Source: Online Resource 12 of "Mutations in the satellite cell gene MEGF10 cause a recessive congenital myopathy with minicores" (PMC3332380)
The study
The authors sequence a family with an unclassified recessive myopathy, find missense changes in MEGF10, and use splice-blocking antisense morpholinos (MO1 to MO4) in zebrafish to test what lowering full-length megf10 does. Uninjected fish and fish injected with a standard control morpholino (COMO) are the comparisons.

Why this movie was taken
It is one of a set of clips recording body shape and movement at 4 days post-fertilization in control and morpholino-injected fish. This one shows a single fish injected with 6 ng of MO2, which targets the intron 5–exon 6 junction and is intended to cause skipping of exon 6. Single greyscale panel that looks like transmitted light; no fluorescent marker is described. Some fish in the study were tested by touch; the caption does not say whether this one was touched. Frame interval and scale are not stated, and the small mark at lower left is not readable. The background shifts between the first and last frames, so the field of view may move.

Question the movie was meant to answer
What are the body shape and movement of a fish given this morpholino, and does it swim as control fish do?

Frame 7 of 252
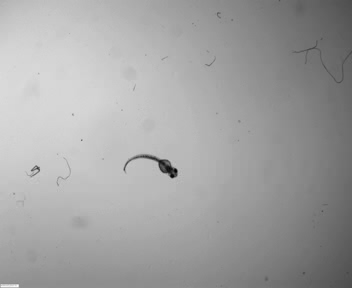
The system is a zebrafish larva at 4 days post-fertilization, an age when a typical larva has a nearly straight body and swims in short bouts. In such larvae, hindbrain and spinal circuits drive motor neurons on the left and right alternately. The segmented trunk muscles shorten in turn against the notochord, and the bend travels tailward to push the fish forward. Megf10 is a transmembrane protein with EGF-like repeats. In mammalian muscle it is linked to satellite cells, where it helps balance myoblast proliferation against differentiation. MO2 should make the transcript skip exon 6 and so reduce full-length megf10; the test is whether this larva can still build and use a working axial musculature.

At this moment the larva holds its trunk and tail in one smooth C, with the tip hooked round to one side. Both pigmented eyes are visible, so we see it roughly from above or below, and the curve is probably largely sideways. The rounded region behind the head is broad against a thin tail, probably retained yolk, perhaps with oedema. One frame cannot separate a fixed body curvature from an active muscle bend; a curve that persists or reverses will help decide.

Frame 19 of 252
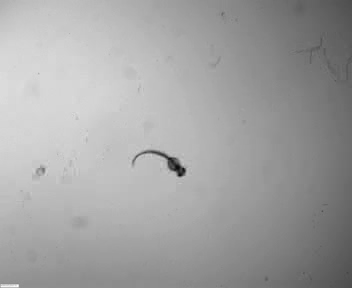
The larva is shifted bodily and comes to rest with its C unchanged, so nothing here clearly shows its axial muscle contracting. During the shift the head and trunk smear into a broad band because the body moves across its own length, while the far tail stays a line because it lies along the direction of movement. The smear matches what the resting shape would leave if it slid by roughly an eighth of a body length without bending. No tail trace forks away from the C.

The debris in the dish jumps the same way as the fish and then partly returns, so dish or water movement probably carried the larva. Relative to that debris it ends only about a tenth of a body length from where it began. A brief stroke hidden in the blur cannot be excluded.

Because the same C goes into and comes out of this disturbance, a persistent curvature is favoured. Sustained one-sided contraction would look the same. No probe is visible, and no response by the fish is clear.

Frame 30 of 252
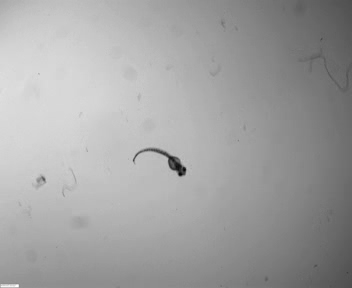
The larva rests and keeps its C: the trunk and tail bend to the same side with nearly the same depth throughout, and no alternating stroke appears. Holding this shape through quiet time, after being carried passively, strengthens the case for a persistent body curvature, though sustained one-sided contraction remains possible.

The fish hardly moves in view while the surrounding particles jump together midway, so it changes position relative to them without a visible tail beat. Probably the dish or water moved and the larva lagged behind; a brief stroke hidden by compression is less likely. The slight lift of the tail tip coincides with that jump and may be passive.

With the larva still, faint regular cross-bands appear along the trunk, probably myotomes, suggesting that muscle segmentation is at least partly preserved. They say nothing about fibre integrity or strength. Both eyes show separately, yet the yolk region bulges toward the inside of the curve, so the body may be rolled and the bend partly ventral.

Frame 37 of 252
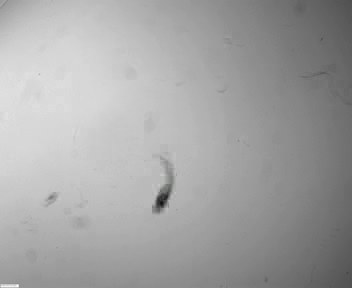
The larva now turns sharply toward the inside of its curve, the first clear sign in these frames of movement produced by its own axial muscle. Its heading has swung by nearly a right angle from rest, and its tail sweeps the opposite way. The bend stays on the same side and may be somewhat shallower, but blur and compression hide the beats.

Just before the turn, the resting C slides across its own length without bending and tilts a little while the debris also shifts, so that first displacement is probably passive dish or water movement. The debris is still streaked during the turn, so the dish has not settled. Its net shift is less than a tenth of a body length, however, and dish movement would not readily rotate the fish so far.

The head and yolk region moves about a third of a body length relative to the debris during the turn. Some of that may be thrust and some water still carrying the fish. A permanently bent body would be expected to turn as it pushes, but the movie cannot yet separate weak muscle from poor swimming mechanics. Turning soon after the disturbance may be a response to it or coincidence.

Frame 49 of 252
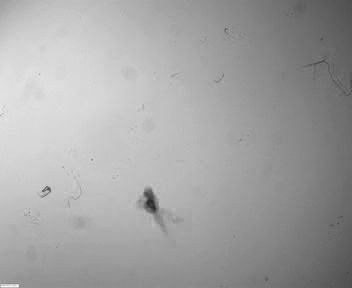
The larva is now actively thrashing and turning on the spot, so its axial muscle can produce vigorous motion, but that motion becomes mainly rotation rather than travel. After a short spell in its usual C, it abruptly reverses heading by roughly half a turn, then reorients again by a smaller angle. The debris shifts back by about a sixth of a body length before settling, so the dish is still moving at first, but rotations this large need the fish's own muscle. Relative to the debris, the yolk shifts only about a third of a body length, and water still swirling after the disturbance may supply part of that.

The tail appears as two or more diverging traces behind a compact head. It has probably been captured at several positions during fast bending or spinning around the heavy front end. Some traces look nearly straight, which weakens my earlier case for a rigid curve: the C may be a resting bias that muscle can partly open. Blended or compressed frames could create the fork, so alternating left–right beats and turning direction remain unproven.

Motor drive and contraction are evidently not abolished, but the bursts yield little forward progress.

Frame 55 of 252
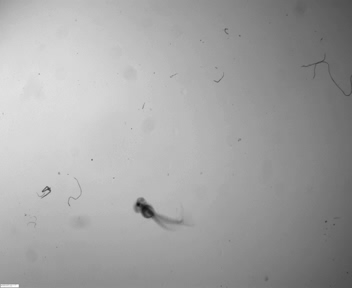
The larva is still driving its tail in a fast, active bout that again turns it rather than carrying it forward. Its heading swings by about 45 degrees around the yolk region, which moves only a small fraction of a body length while the nearby particles stay put.

The tail again shows several traces, now with a fairly crisp head and yolk, so the tail is probably beating within one exposure; the denser traces may mark where it slows at the ends of its strokes. One trace nearly continues the head–yolk axis, whereas the other deflects and hooks to one side. No comparable stroke appears on the opposite side. This fits contraction superimposed on a persistent curvature, giving lopsided thrust, but weaker muscle on one side or a biased turning command could look similar.

The earlier fork barely changes until the larva suddenly reappears reoriented, so those frames are probably one repeated exposure, not a held posture, and beat timing cannot be measured.

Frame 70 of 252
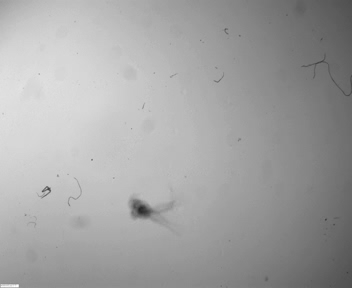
The larva keeps beating, now with a wider sweep that rocks its whole body about the yolk instead of carrying it forward. The head, crisp at first, smears across several orientations, while the tail traces fan out to roughly 50–60 degrees apart. The yolk stays the densest part and moves only slightly, so it lies near the pivot. Head yaw of this size is probably recoil: tail forces swing the front end because the bend does not travel tailward effectively.

The two main tail traces differ in shape, one nearly straight and the other with a hooked tip, so axial muscle is probably cycling the trunk between straighter and more curved postures. Their roots, however, leave the yolk roughly opposite the extremes of the head's swing. Much of the fan is therefore probably whole-body yaw, and traces on both sides of the average axis do not show left and right strokes. One-sided beating is neither supported nor excluded here. Repeated drive with little thrust favours ineffective mechanics over paralysis, but does not exclude weak muscle.

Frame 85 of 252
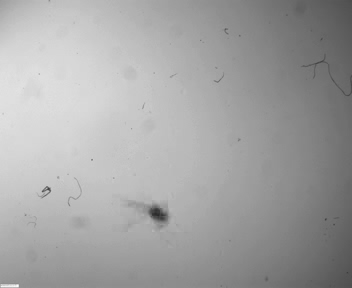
The larva keeps turning on the spot, reversing its heading by roughly half a turn overall while its yolk ends only about a fifth of a body length away. Nearby particles stay put, so its own muscle drives the turns. The direction of the largest, abrupt turn is not resolved.

Before that turn, one fairly crisp view shows the head and yolk in line and the trunk bending away behind them. The densest tail trace curves to one side, and a fainter hooked trace lies farther out on that same side; no comparable trace appears opposite. An earlier view also has two spread traces, but the head there is doubled too, with one head position roughly opposite each trace, so whole-body yaw can explain that fork.

The crisp view therefore gives some support to strokes biased to one side, the side of the resting C, which the smeared view at frame 70 could not test.

Such strokes would deliver torque more than thrust. A curved axis, weaker muscle on one side or biased motor drive could each cause them. In the current frame, compression hides the tail's shape.

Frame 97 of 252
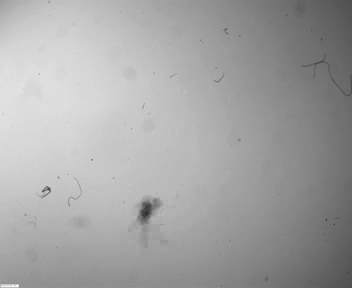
The larva keeps thrashing and turning without swimming away: its heading changes by roughly half a turn, then by a further third of a turn or so. Its yolk shifts only about a fifth of a body length each time while nearby particles stay fixed, so its own axial muscle powers the turns.

The useful comparison is between the two roughly opposite headings. In each, one tail trace roughly continues the head–yolk axis while the other deflects toward the same side of the body, assuming the fish did not roll. This fits lopsided strokes, with the trunk cycling between nearly straight and bent. The head is smeared or doubled in both views, however, so whole-body yaw could produce part of each fork, and the support is modest. Existing curvature could bias each stroke toward torque, though unequal muscle force or motor drive remains possible.

The bout shows no clear decline, so the motor circuits still recruit muscle repeatedly. Near-identical views between sudden reorientations again prevent measurement of beat rate or fatigue.

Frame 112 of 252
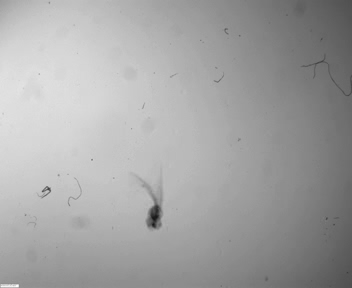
The larva keeps beating hard but still turns in place. It swings its tail through a wide fan, then reverses heading by roughly 150 degrees while its yolk moves only about a quarter of a body length. Nearby particles stay put, so its own muscle powers the turn.

Before the reversal, three tail traces span roughly 80 degrees and the head is caught in two main positions. Two of the traces lie almost straight behind those two head positions, so they are probably one straightened body at two moments of yaw, rocking about the heavy yolk. The third trace lies on the usual bend side. The fan therefore shows that muscle can open the C, but not that the tail strokes left and right.

After the reversal the evidence is cleaner. With the head and yolk crisp and in line, the trunk bends to one side with a fainter hooked trace on that same side; a nearly straight trace then joins the curved one. The trunk probably still cycles between straighter and bent, favouring torque over thrust. Its ability to straighten argues against a rigid C, but leaves muscle strength untested.

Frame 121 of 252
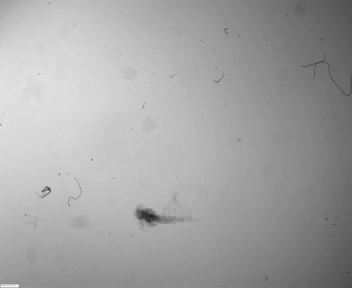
The larva makes another turn on the spot, and this time the direction can probably be followed: its head swings about a quarter turn toward the side its tail curves to. An intermediate view catches the head smeared between the starting heading and one nearer the final heading. The yolk shifts only a small fraction of a body length and nearby particles stay put, so axial muscle powers the turn.

In that view the two main tail traces fan by about 50 degrees, but each can be paired with one of the two head positions. Much of this spread is therefore probably whole-body yaw, a caution against reading every fork as trunk bending. A separate faint hooked trace, probably the distal tail, lies on the habitual bend side both during and after the turn, assuming no roll.

This again favours bending biased to one side, producing torque rather than thrust. Compression obscures the current tail shape, so an opposite stroke could be missed.

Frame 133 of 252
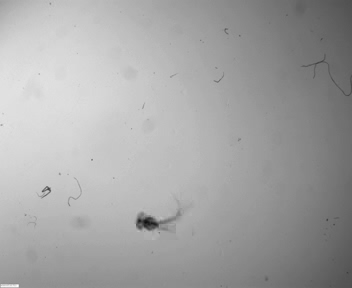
The larva briefly bends more gently, then resumes beating hard, still rocking in place rather than swimming. Its heading swings by roughly 30 degrees toward the tail's bend side, then back by about 50, while the yolk shifts only a small fraction of a body length and nearby particles stay put. Hidden larger turns cannot be excluded.

Between the swings, the head and yolk are crisp while the distal tail is doubled and its tip spread. Axial muscle is therefore probably driving small tail movements without enough recoil to swing the head. The trunk stays curved to its usual side throughout that view. Both eyes are separate and the yolk looks nearly symmetric about the body axis, so this bend is probably mostly sideways, weakening my frame 30 suggestion of a partly ventral curve.

Now the tail arcs to the same side with a forked end. A short second trace lies slightly across the axis, but it overlaps the trunk's previous position and may be a compression remnant, so it is weak evidence for an opposite stroke.

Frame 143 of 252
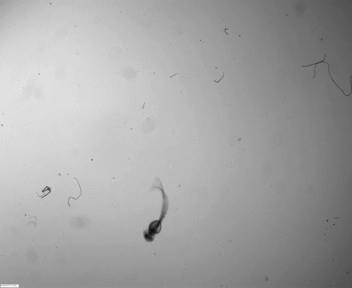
The larva turns again by its own effort, ending in a gentler stroke in which mainly the distal tail moves. Its heading changes by roughly 50 degrees while the yolk shifts only about a tenth of a body length and nearby particles stay put. The shortest turn between these headings is away from the tail's bend side, so the persistent curve does not simply dictate turn direction. A longer turn the other way is possible, because the change is abrupt.

Before the turn, the short trace across the body axis becomes a cleaner taper as compression clears, so at frame 133 I probably dismissed it too readily: the trunk may swing slightly past straight, though head yaw could contribute. Afterwards, the trunk keeps one smooth arc to its usual side, while the tail tip fans between a straighter and a hooked position. Axial muscle probably moves the tail around a curved resting shape. Near-identical views after the turn cannot show whether beating has slowed.

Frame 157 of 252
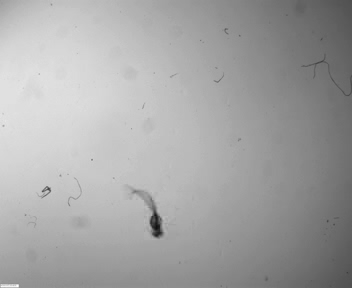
The larva stops beating, rests, then starts again, so its motor circuits still break activity into bouts. After a turn of roughly 65 degrees, the whole tail becomes one crisp line, unlike the spread traces before it, so the axial muscle is nearly still. The trunk settles into the same C, bent to the usual side, with faint cross-bands that are probably myotomes. Near-identical views leave the length of the pause uncertain.

The relaxed fish returns to this curve after vigorous beating, while nearly straight traces appear only during activity. The C is therefore probably the resting body shape, and the muscle must work to open it; sustained one-sided contraction is now less likely.

The new burst swings the heading by about 120 degrees, by the shortest path toward the bend side, then about 90 degrees back. The yolk moves only a small fraction of a body length, so the restart again yields rotation without travel. No probe is visible, so the burst may be spontaneous.

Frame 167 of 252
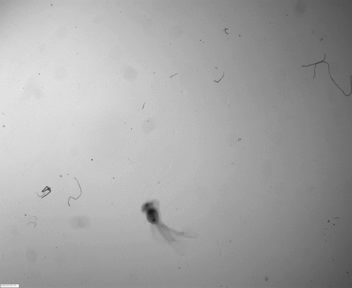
The larva continues its new bout with a gentle phase and then a violent one, and again the output is rotation. At first the head and yolk are crisp while only the distal tail is doubled, its tip fanning around the usual curve. Small tail beats probably do not generate enough recoil to move the front end. The larva then reverses heading by roughly 150–170 degrees in an abrupt, unresolved step. Its yolk moves only about a sixth of a body length and nearby particles stay put, so axial muscle powers the turn.

Now the head smears across several orientations and the tail fans by about 40 degrees, with one trace near the body axis and another deflected to the usual side. Head yaw could account for much of that fan. The dark trunk line crossing the yolk centrally before the turn supports a mostly sideways curve. A strong turn soon after a rest shows that motor drive can restart vigorously, but neither beat rate nor force can be measured.

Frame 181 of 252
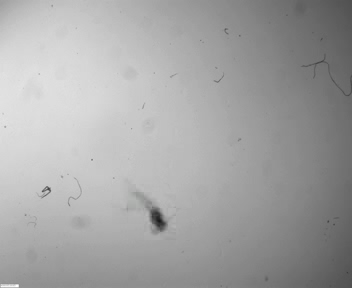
The larva stops again, relaxes into its usual C, then restarts a violent burst that still yields only rotation. After a turn of roughly 130 degrees, the head, yolk and whole tail are crisp, and cross-banding, probably myotomes, sharpens along the trunk. A second return to the same curve supports a resting body shape rather than an active bend.

On restart the larva swings its heading by about 150 degrees, then by roughly 120. Its yolk shifts about a fifth of a body length and returns. At the burst's peak, two nearly straight tail traces spread by about 45–50 degrees, matched by two head positions. They could be opposite bends or one straightened body yawing, but either way the muscle probably opens the C.

Some loose specks near the fish shift in different directions while more distant ones hold still, probably because its tail stirs water. My repeated statement that nearby particles stay put is therefore too broad here. The current tail is too blurred to judge.

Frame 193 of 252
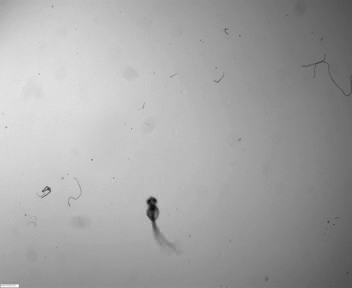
The larva keeps thrashing through the bout, and its muscle again turns it almost exactly about the yolk. As compression clears, the tail I could not judge at frame 181 resolves into a main trace behind the yolk and a fainter, hooked trace on the usual bend side. The larva then swings by roughly 50–70 degrees and next by about 140, both toward that side by the shortest path, while the yolk moves less than a tenth of a body length. The steps are abrupt, so longer turns the other way remain possible.

Between these turns the head and yolk are crisp, so head yaw cannot explain the spread tail. One trace leaves near the body axis and curves back, another runs more directly, and the tip hooks, all on the usual side. This is good evidence for lopsided bending, and weakens frame 143's suggestion that the trunk passes straight. The trunk now arcs to that side again; its blurred distal tail suggests continued beating, but compression leaves this uncertain.

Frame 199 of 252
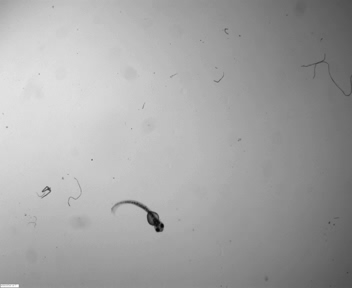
The larva ends a gentle phase of beating with one more turn on the spot, and its axial muscle then falls nearly quiet. Before the turn, the tail left unclear at frame 193 resolves into at least two distal traces, both on the usual bend side, behind a fairly steady head and yolk. The muscle was therefore still driving small, one-sided tail strokes, which settles the doubt I left there.

The larva then swings its heading by about 145 degrees, by the shortest path toward the bend side, while its yolk moves only about a tenth of a body length. The step is unresolved, so its true path is unknown.

The trunk now returns to its C, crisp enough to show faint cross-bands, probably myotomes, while the tail tip stays blurred. The larva is probably coasting to a stop or making a last small distal stroke. A third return to this curve as activity falls supports a curved resting body, though one quiet view does not prove full relaxation.

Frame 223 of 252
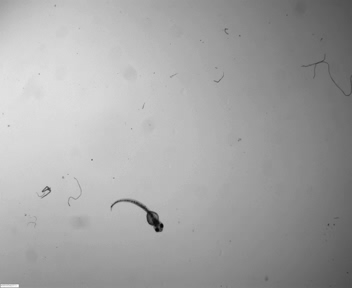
The larva ends its bout and rests, its axial muscle falling quiet with the body still curved. The blurred tail tip noted at frame 199 soon sharpens into a single hooked end. That blur was therefore probably a last small distal movement, active or coasting. The tail settles slightly outward as it stops, leaving the C marginally more open. The final movement had probably carried the tail a little inside its neutral position, and passive recoil of the axis then returned it.

From then on, head, yolk and tail hold their positions, with faint cross-bands, probably myotomes, along the trunk. A few loose specks drift slowly meanwhile, so this is probably a genuine pause rather than one repeated exposure. This is the clearest quiet spell since the thrashing began, and it strengthens the case for a curved resting body over sustained contraction. The pause itself does not reveal fatigue, because healthy larvae also rest between bouts.

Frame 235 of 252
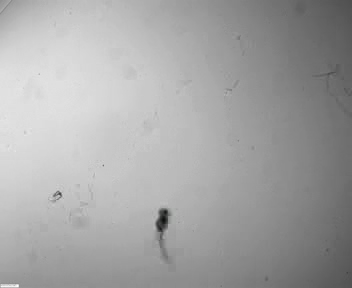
The resting larva is first carried passively, then restarts with a strong turn. During the carrying, its C keeps its shape while the whole body tips by about 15–20 degrees. The debris and the larva shift the same way, and what may be the dish edge enters the field, so the dish probably moved. Keeping the C while being pushed again supports a resting curvature.

The larva then reverses heading by roughly 150 degrees, far more than the passive tilt, so axial muscle probably powers this turn. Debris shifts again, but relative to it the yolk ends almost where it began: once more, rotation without travel. The turning direction is unresolved. The tail trails close to the body axis and deflects toward its usual side, though compression hides its shape.

As at frame 37, strong turning follows a bulk shift. Water motion may have excited hair cells and triggered the motor circuits, but earlier shifts brought no clear response, so coincidence remains possible.

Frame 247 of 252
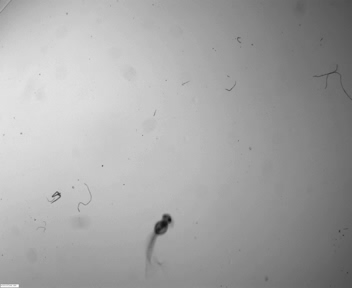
The larva sustains the bout it had just restarted, and its axial muscle again delivers turning without travel. The tail left unclear at frame 235 resolves into a main trace curving to the usual side, with a fainter hooked tip farther out on that side. A weak shadow flanks the proximal trunk on the other side, but the head is smeared too, so whole-body yaw could explain it.

The larva then swings its heading by about 135 degrees, by the shortest path away from the bend side, and next by roughly half a turn. Its yolk shifts about a sixth of a body length and returns almost to its start while debris stays put. The abrupt steps hide the true paths.

With head and yolk now fairly crisp, the distal tail spreads between a straighter and a hooked position, probably a gentler stroke around the curved resting shape. Repeated restarts make paralysis untenable, but ineffective mechanics still cannot be separated from weak muscle or biased motor drive.

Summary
In a typical larva, spinal circuits contract left and right myotomes alternately, sending bends tailward for thrust. In this MO2-injected larva, axial muscle moved the body vigorously but mainly turned it in place. Frame numbers give the timing, since the interval is unknown; each recorded image is held for six frames, leaving about 41 distinct views.

The larva began in a C (frame 7) and kept it while dish or water movement carried it (frames 13–36). It turned by its own effort at about frame 37, then thrashed and reoriented repeatedly (frames 43–144), its tail tracing nearly straight and hooked positions. It fell still in the same C at frames 145–150 and 169–174, restarting each time, then quieted at about frame 199 and rested until frame 228. After another bulk shift it made a strong turn (frame 235) and was still beating at frame 247.

The motor system therefore starts, stops and restarts, while the curved axis probably converts much of its work into torque.

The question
This larva does not swim as the filmed controls do. At every rest its trunk and tail bend through about 95–110 degrees, and the straight line from head to tail is only about 0.8 of body length. It moves in energetic bouts, but from frame 55 to 228 its yolk stays within a zone about a third of a body length across. It shifted about 0.8 of a body length relative to debris during frames 30–60, while the dish was also moving, so how much of that was swimming is uncertain. It is not paralysed.

No control appears in this clip. In the study's companion films, the uninjected and COMO larvae are straight. The COMO larva moved forward by about three quarters of a body length in two views before any touch, and after touch covered more than one and a half body lengths within one view. A larva given 3 ng of MO2 also held a C and turned without swimming away.

These are single fish, and the frame interval here is unstated. No probe is visible in this clip. Blur and repeated images hide beat rate and force. The movie therefore cannot separate weak muscle from bent-body mechanics or biased motor drive, or show that loss of megf10 is the cause.

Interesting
1. The trunk probably straightens during beating but returns to the same C at rest (frames 145–150, 169–174, 205–228), and kept it while carried passively. This suggests a passive curvature, perhaps in the notochord or in unequal muscle growth. Confidence is moderate. Paralyse fish with tricaine or α-bungarotoxin, see whether the C remains, then image notochord and myotomes.

2. Strokes may be biased to one side. When the head is fairly crisp (frames 84, 108, 132, 144, 198), the tail traces lie on the bend side, although turns may go either way (frame 143). Many wider forks instead pair with two head positions (frames 102, 120, 180), so they are largely whole-body yaw. Curvature, unequal muscle force or uneven motor output could explain a bias. Confidence is low to moderate. Combine high-speed video with paired left–right motor nerve recordings and muscle force measurements.

3. The yolk region is about 13–14 pixels wide against about 9–10 at that level in the COMO larva, and lies near the pivot throughout. The body is also about 65 pixels long against 74–79 in the two controls, with scale marks of similar length. Retained yolk or oedema and a short axis could reflect delay, poor circulation or morpholino toxicity. The 3 ng MO2 larva has a C without an obvious bulge, so the bulge is probably not needed for the curve. Confidence in the bulge is high, in its cause low. Use side views, heart imaging, COMO siblings, mRNA rescue and a megf10 mutant.

